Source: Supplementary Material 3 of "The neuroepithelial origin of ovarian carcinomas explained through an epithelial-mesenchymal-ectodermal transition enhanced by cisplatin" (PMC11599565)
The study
The authors expose human ovarian carcinoma cells, mainly the SKOV3 and OVCAR-3 lines, to cisplatin (1-2 µg/ml, typically about two weeks) and examine their shape and markers. They also study untreated lines, primary cells from patient ascites, organoids and ovarian tissue.

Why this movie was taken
It appears to belong to the live observation of cell shape, cell division and contacts between cells in 2D culture. The cells are probably SKOV3, possibly cisplatin-exposed, but no label confirms the line or treatment. It is a single panel of transmitted-light (phase-contrast-like) imaging; no fluorescent marker is described, so bright or coloured fringes should not be read as reporters. Frame interval, duration and scale are not given.

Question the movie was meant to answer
How do the shapes of these cells, and their contacts with neighbouring cells, behave over time?

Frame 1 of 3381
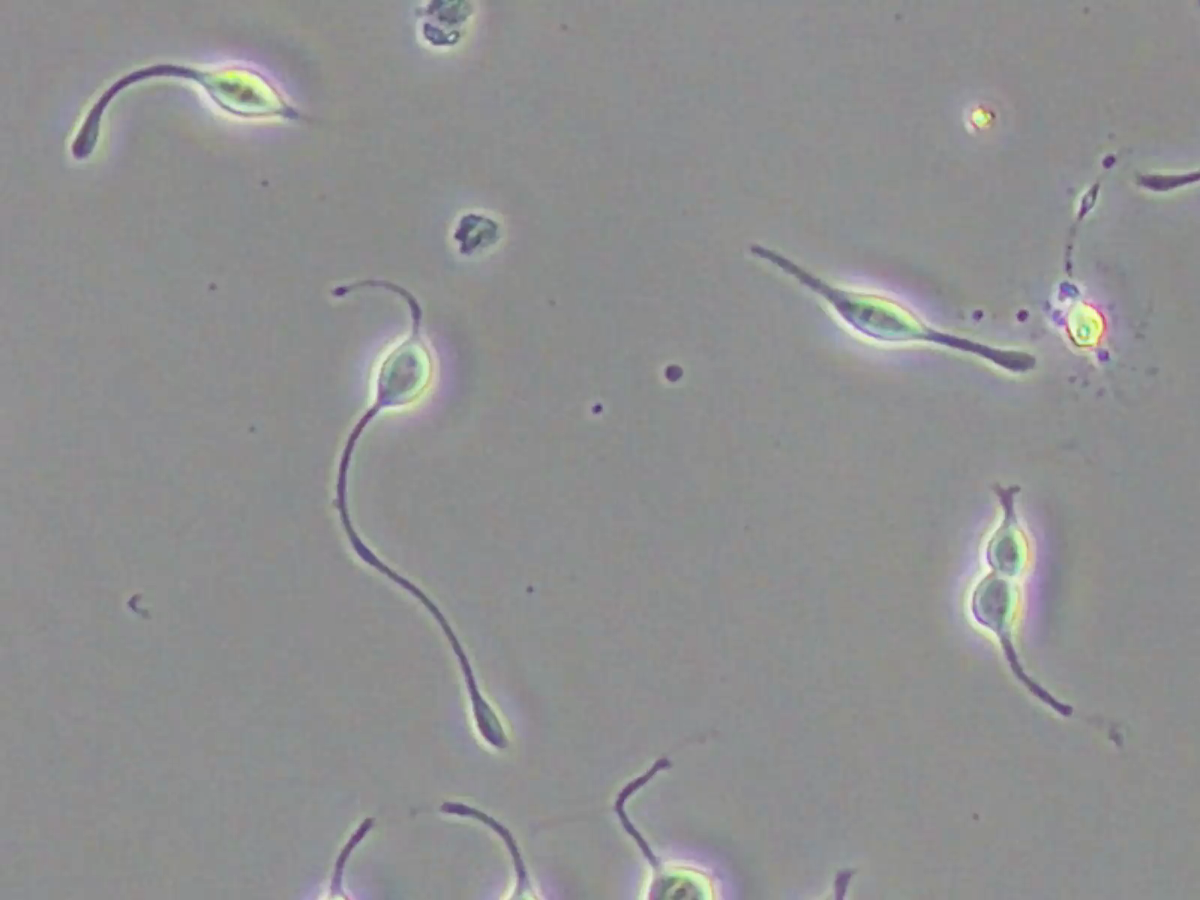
These are human ovarian carcinoma cells, probably SKOV3, growing sparsely on a flat substrate. In culture, SKOV3 cells usually spread as flat epithelial-like or spindle-shaped cells: actin-driven protrusion and adhesions to the substrate pull the edge outward, myosin contracts the body, and microtubules support long extensions. The movie asks how these cells hold or change their shape, and whether they make, keep or break contacts with neighbours; cisplatin exposure is possible but unconfirmed.

At the start, most cells have a neuron-like form. Each gathers its nucleus and most of its cytoplasm into a compact, thick body, which gives the strong phase halo, and sends out one or two thin processes. One process runs several body lengths and ends in a club-shaped swelling, probably where the cell grips the substrate or collects cytoplasm. Without broad lamellae, these cells probably adhere mainly at their tips and bodies.

Two cells press their bodies together, with their processes pointing in opposite directions. They could be recent daughters or neighbours that met; one frame cannot decide. Nearby, a shrunken, refractile body surrounded by blebs and a beaded strand is probably a dying cell. One bipolar cell extends a process toward it, but no contact is visible yet.

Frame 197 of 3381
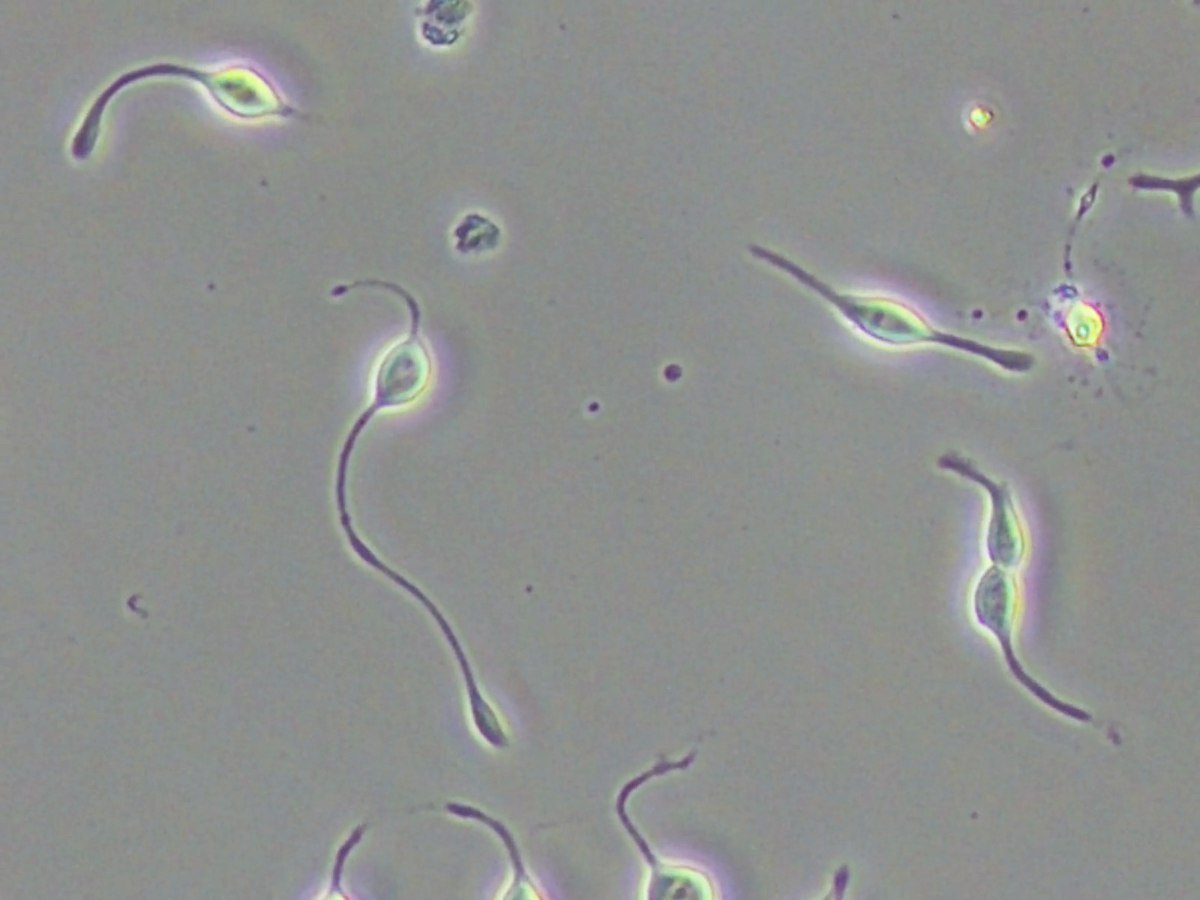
The joined pair is reshaping by growth at its outer tips while the cells keep their contact. The upper cell began with a forked tip; one prong lengthened early and bent away from the body's axis, while the other shrank to a small spur at the bend. Probably actin assembly and new adhesions favoured one branch, with microtubules following it. That cell's body then became longer and narrower, as if drawn toward the new grip, and its partner's process also advanced, along a faint strand that may be a retraction fibre. The bodies still meet at a narrow waist, so the junction withstands whatever pull the tips exert. Whether they are sisters remains open.

Elsewhere, activity is also confined to tips: one cell at the lower edge extends its process, and the cell entering from the side reveals a branch. The longest cell barely changes, so its process seems stably anchored. The probable dying cell stays inert, and the nearby bipolar cell has not reached it.

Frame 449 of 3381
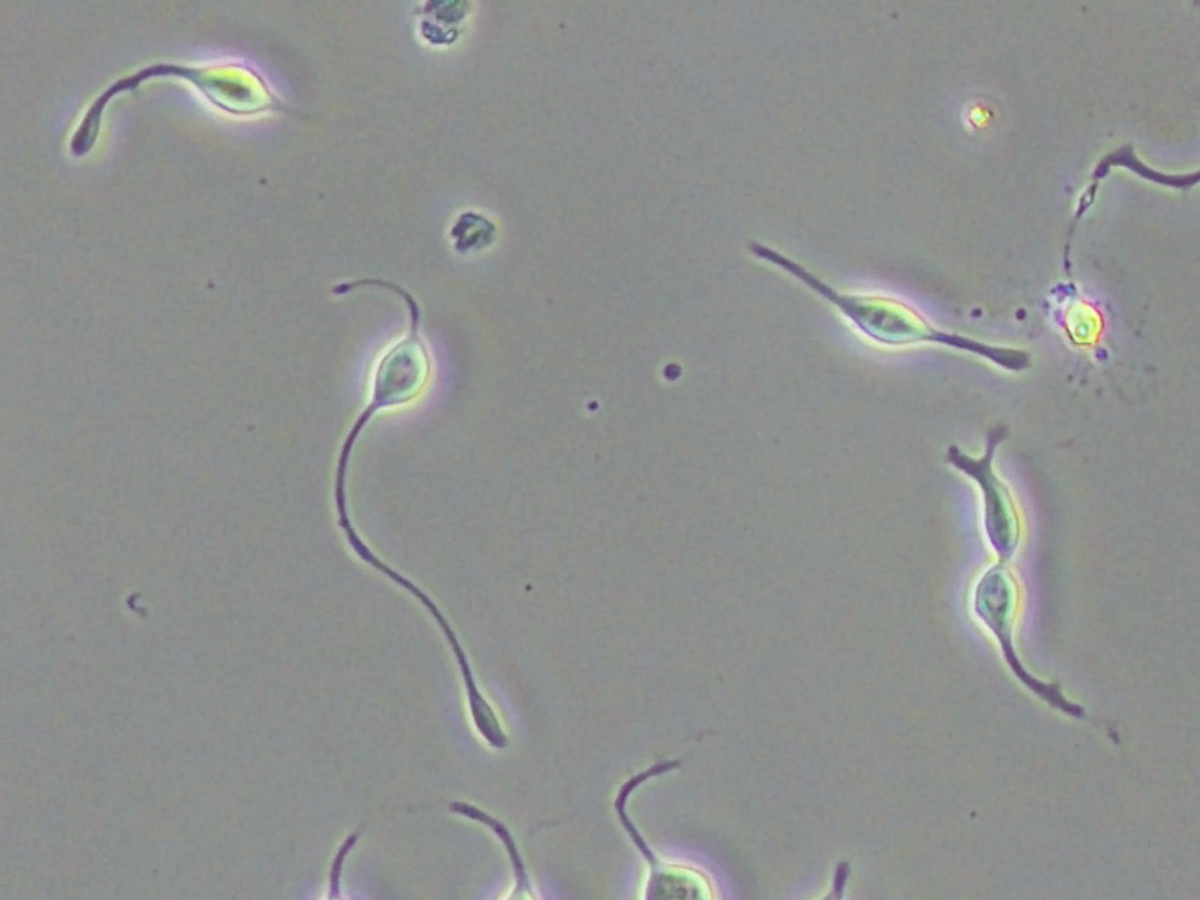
The cell entering from the side has found the probable dying cell's remains: its process turns toward the far end of the beaded strand and meets the terminal bead. That bead had stayed in place until then, but now shifts along with the tip toward the next bead, so the cell really touches it and moves it rather than passing over it. As this tip advances, its side branch shrinks to a low spur, so growth again favours one branch. The strand may offer membrane or matrix to grip, although a chance encounter is possible, and whether the cell adheres to the bead is not shown. The inert body shows no response.

The pair's upper cell reverses its earlier choice. Its bent prong holds, then shortens slightly, while late in the interval a new prong grows out rapidly beside it and the body straightens toward it. The bent prong was therefore exploratory, not a lasting commitment. Its partner sprouts small spurs along its process as the tip withdraws slightly, probably from local actin bursts along the shaft. The waist between them still holds. The longest and the bipolar cells barely change.

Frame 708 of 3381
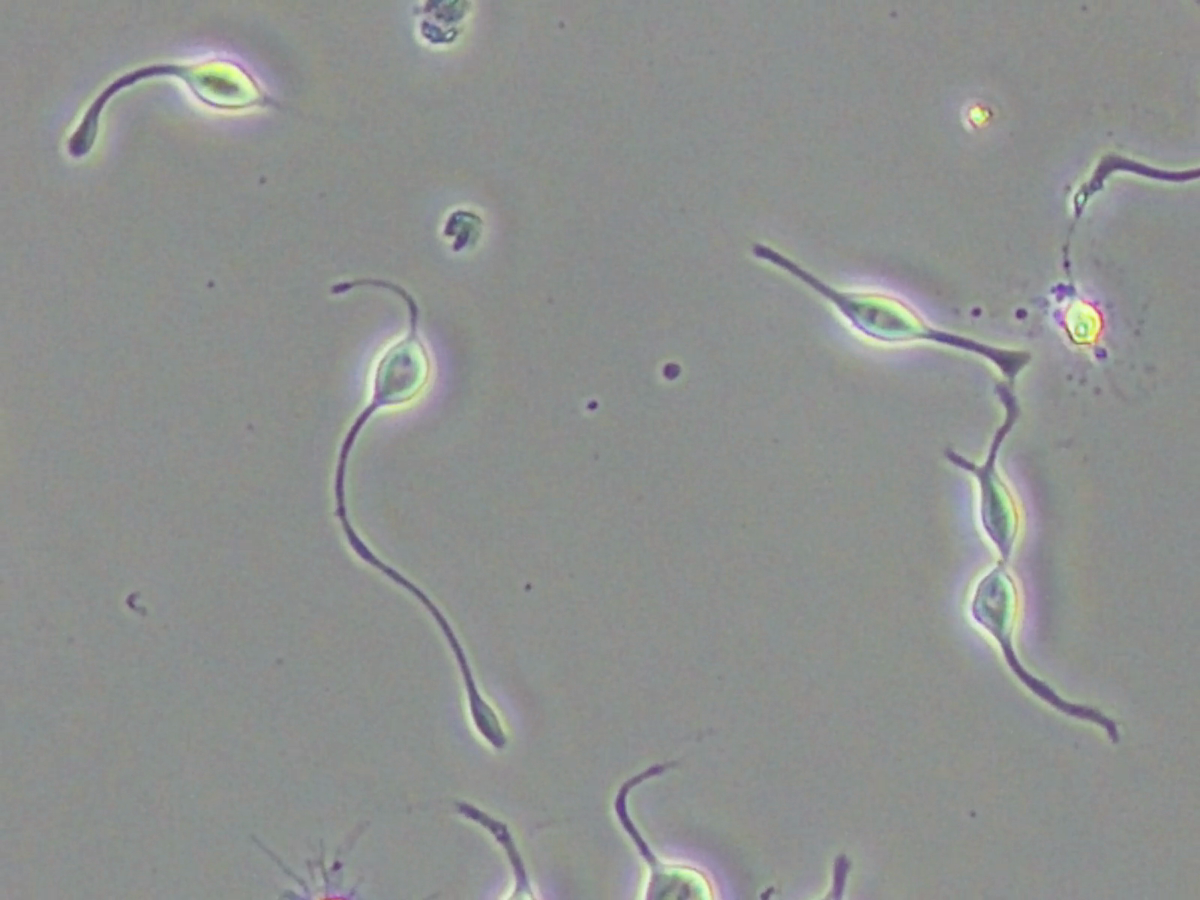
The pair's upper cell has made a new contact, so three cells now form a chain. Its new prong hesitates, bending and reorienting with little net gain, then extends quickly and meets the club-shaped tip of the bipolar cell, while the older prong thins. Actin growth and cytoplasm probably shift into the winning branch. The bipolar tip was nearly still beforehand; after contact it flares and is drawn toward the newcomer, suggesting an adhesive, tension-bearing link. The link then narrows to a thin neck but holds; cadherin adhesion is plausible but untested. The original waist also persists, and the lower partner's tip regrows along its strand to the remnant at its end, its spurs smoothing away.

At the lower edge, one cell pulls in its process soon after the interval begins and shows a round, refractile body, leaving a faint strip and a dark knot on the old path. Only later, with the body already round, do fine straight fibres push outward from its edge over clear substrate. Because they advance after rounding, they are not retraction fibres left behind by it. Apoptotic cells elsewhere send out thin protrusions after rounding and blebbing, so early death is plausible; spikes from an attempt to respread would also fit.

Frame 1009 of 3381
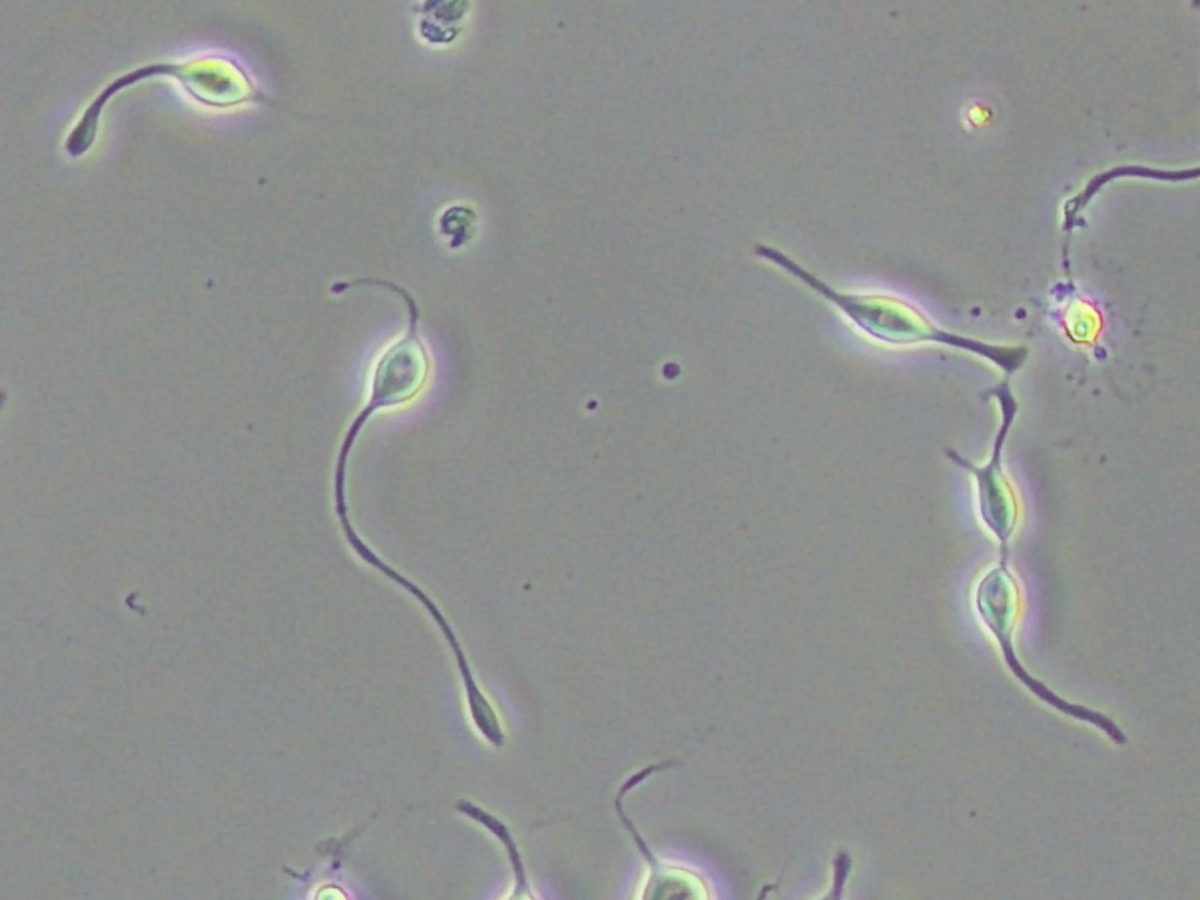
The three-cell chain persists, but its links are now being drawn fine. Where the upper cell meets the bipolar cell, the prong first keeps a narrow contact, then its tip hooks sideways into a small lobe and the link fades almost to background. By the end a thin thread again clearly joins the prong to the bipolar tip, with the lobe left as a small stub. Either an adhesive tether survived throughout, or the cells let go and touched again; a fine thread could escape detection here. The pair's waist also stretches into a slender bridge as the upper body shortens away from its partner, probably through actomyosin contraction. A dark bead now sits on this bridge, close to the lower partner. A midbody would look like this, so a persistent division bridge is somewhat favoured over a drawn-out junction, although a bead of cytoplasm would also fit.

At the lower edge, the rounded cell's fibres stop growing early in the interval and quickly collapse into isolated dark droplets, as the round body comes back into view among them. Fibres that grow out and then break into beads make death more likely than mitosis; the cell neither respreads nor divides. Its neighbour's process thins along the shaft, gathering its contents into a dark bulge. The entering cell's tip creeps further along the beaded strand and its sharp bend smooths, suggesting traction.

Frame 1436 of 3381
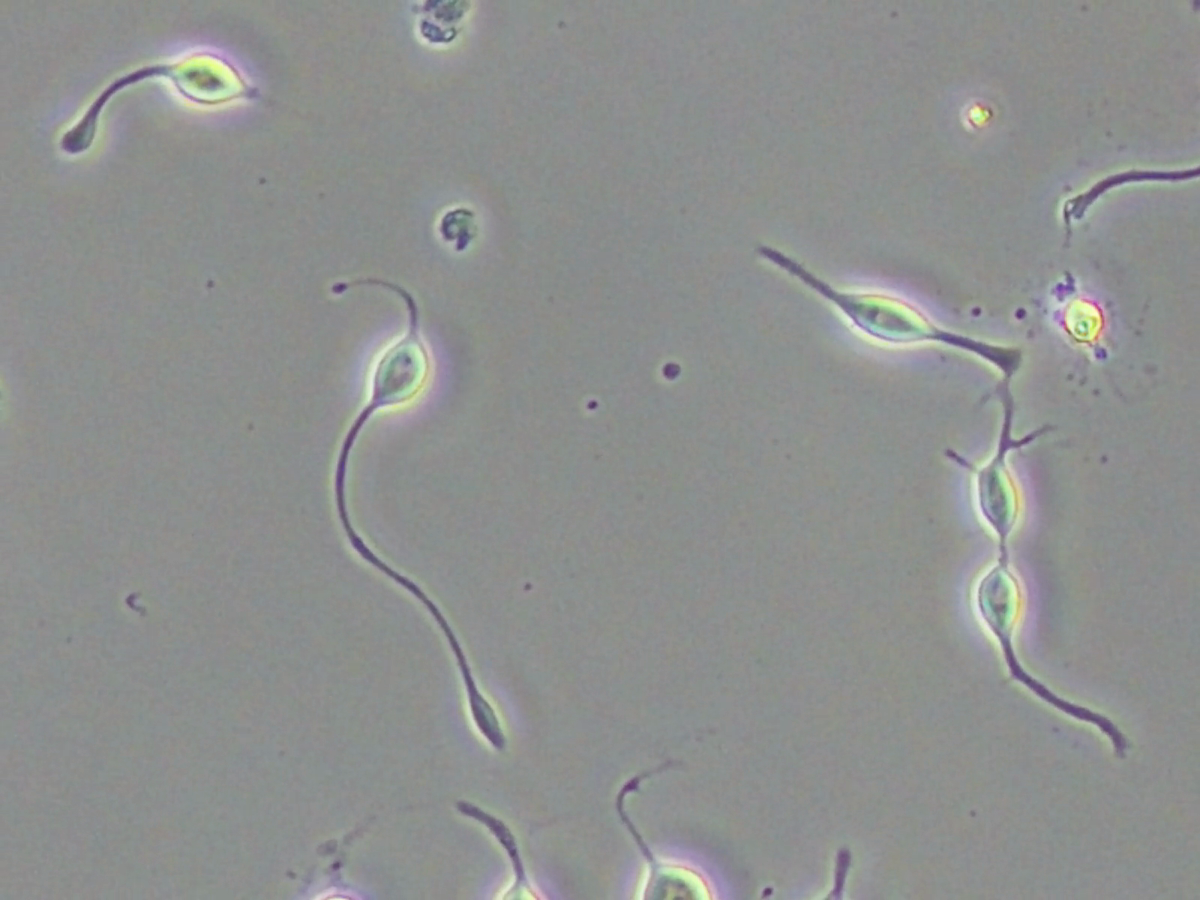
The upper cell keeps its link to the bipolar cell while it tests other directions. The small lobe near the contact grows out as a side branch and curls back toward the cell's own body, then thins and almost disappears. Late in the interval a new branch fans out lower on the shaft, briefly gains a swollen tip, and is thinning by the end. Probably local actin bursts start these branches, and those without firm adhesion shrink, while the older spur holds. The link pales as the curled branch reaches its greatest length, then recovers. The connecting process ends slender and straight, as if under tension, yet stays joined to the flared bipolar tip. That favours a surviving tether over repeated touching. The waist between the pair also holds.

The beaded strand fades between the entering cell's tip and the probable dying cell, leaving a gap. Pulling by that tip or spontaneous breakdown could explain this; the tip itself hardly advances. At the lower edge, the rounded cell's last visible fibre shrinks to a droplet and its body shows no respreading, as expected of a dead or dying cell. A small process at the same edge shrinks to a dot. The longest cell stays nearly unchanged.

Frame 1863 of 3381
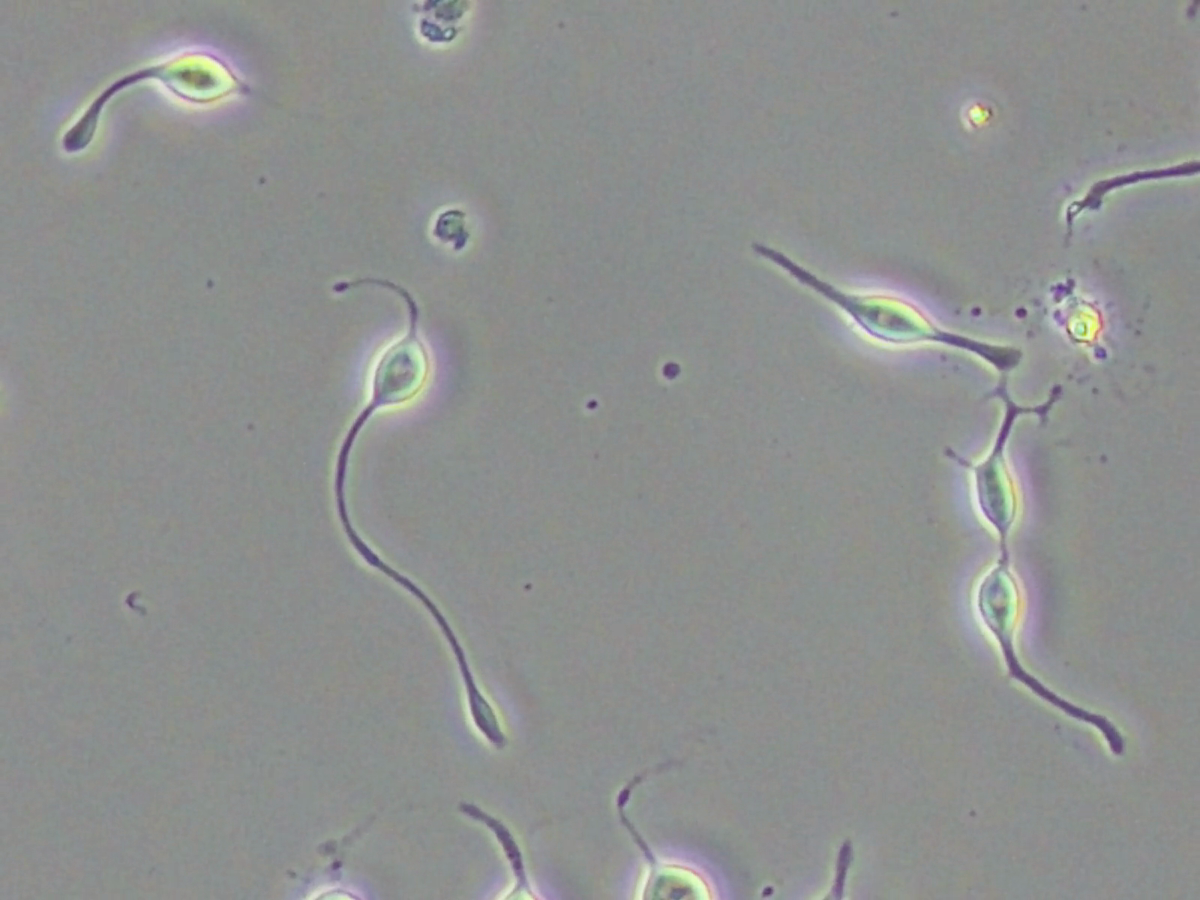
The upper cell puts its growth into a side branch while keeping a slender link to the bipolar cell. The thinned branch survives: its base moves outward along the shaft, toward the contact, as a twin spur curls out on the opposite side. The spur then shrinks while the branch thickens and hooks back toward its own cell body. It holds that shape, then splays its tip and ends with a prong pointing the opposite way. Local actin assembly fed by cytoplasm flowing into the shaft would fit, with the tip turning because no direction has found lasting grip. The bipolar tip stays flared. The link nearly vanishes just after the interval begins and is clearer afterwards, so a brief break at that point could be missed.

The entering cell briefly flares a broad protrusion from its shaft, gone by the end, and its process straightens without its tip advancing. The pair's waist holds, and the longest cell stays nearly unchanged.

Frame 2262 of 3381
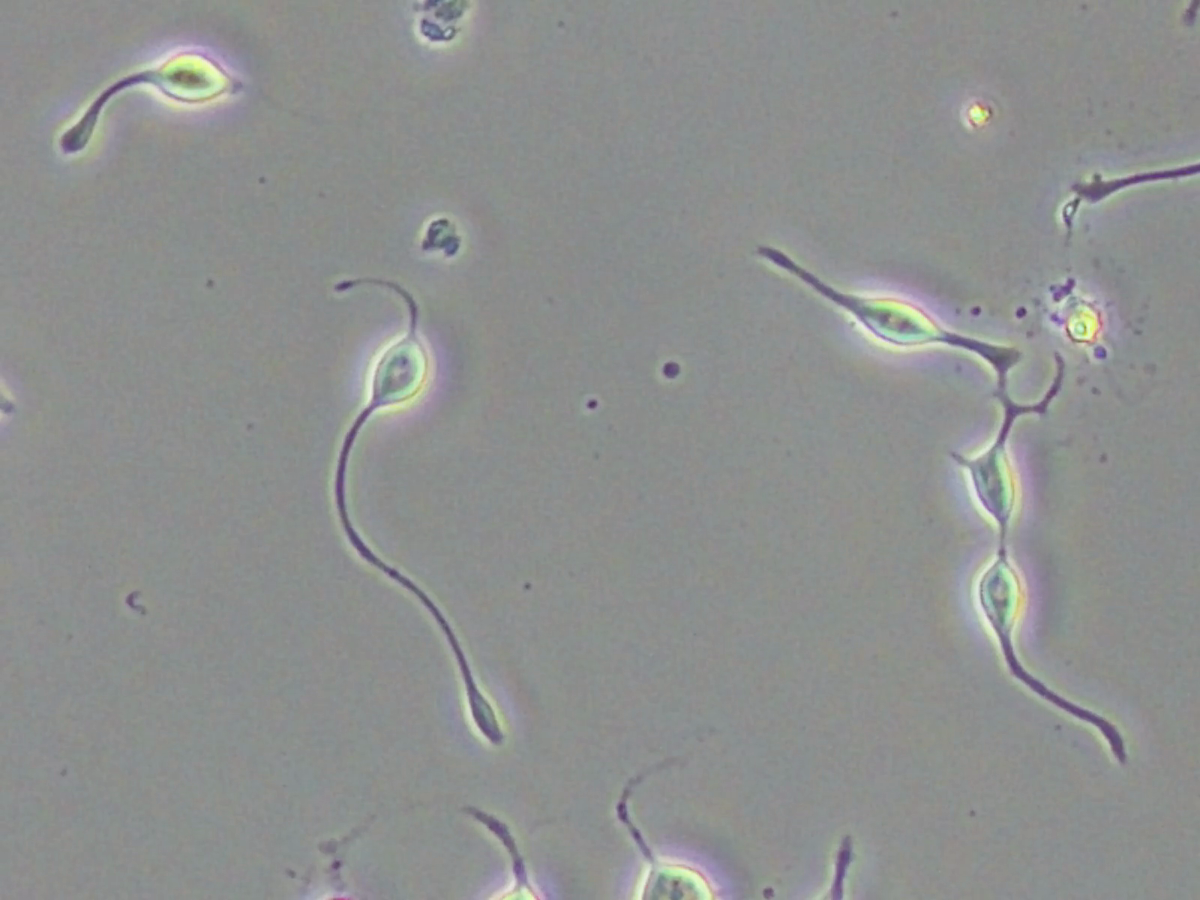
The upper cell resolves its splayed side branch into a single direction and strengthens its link to the bipolar cell. The upward prong elongates early while its competing prongs shrink to a small knob at the bend. It then gains little more length, curving and tapering toward the probable dying cell without touching it. Local actin assembly probably sustains this prong; debris-associated cues might guide it, but the movie cannot separate that from chance.

Meanwhile, the link becomes darker and more continuous, and the bipolar tip is drawn into a point aligned with it. Cytoplasm may be filling the connecting process while a stable adhesion carries tension. This further supports a persistent contact, though not its molecular identity. The older spur shortens slightly as its base broadens into the body, and the slender waist between the pair holds.

The entering cell's process thickens near its end and raises a blunt protrusion late on, but its tip does not advance. The longest cell remains nearly unchanged, so remodelling is still local.

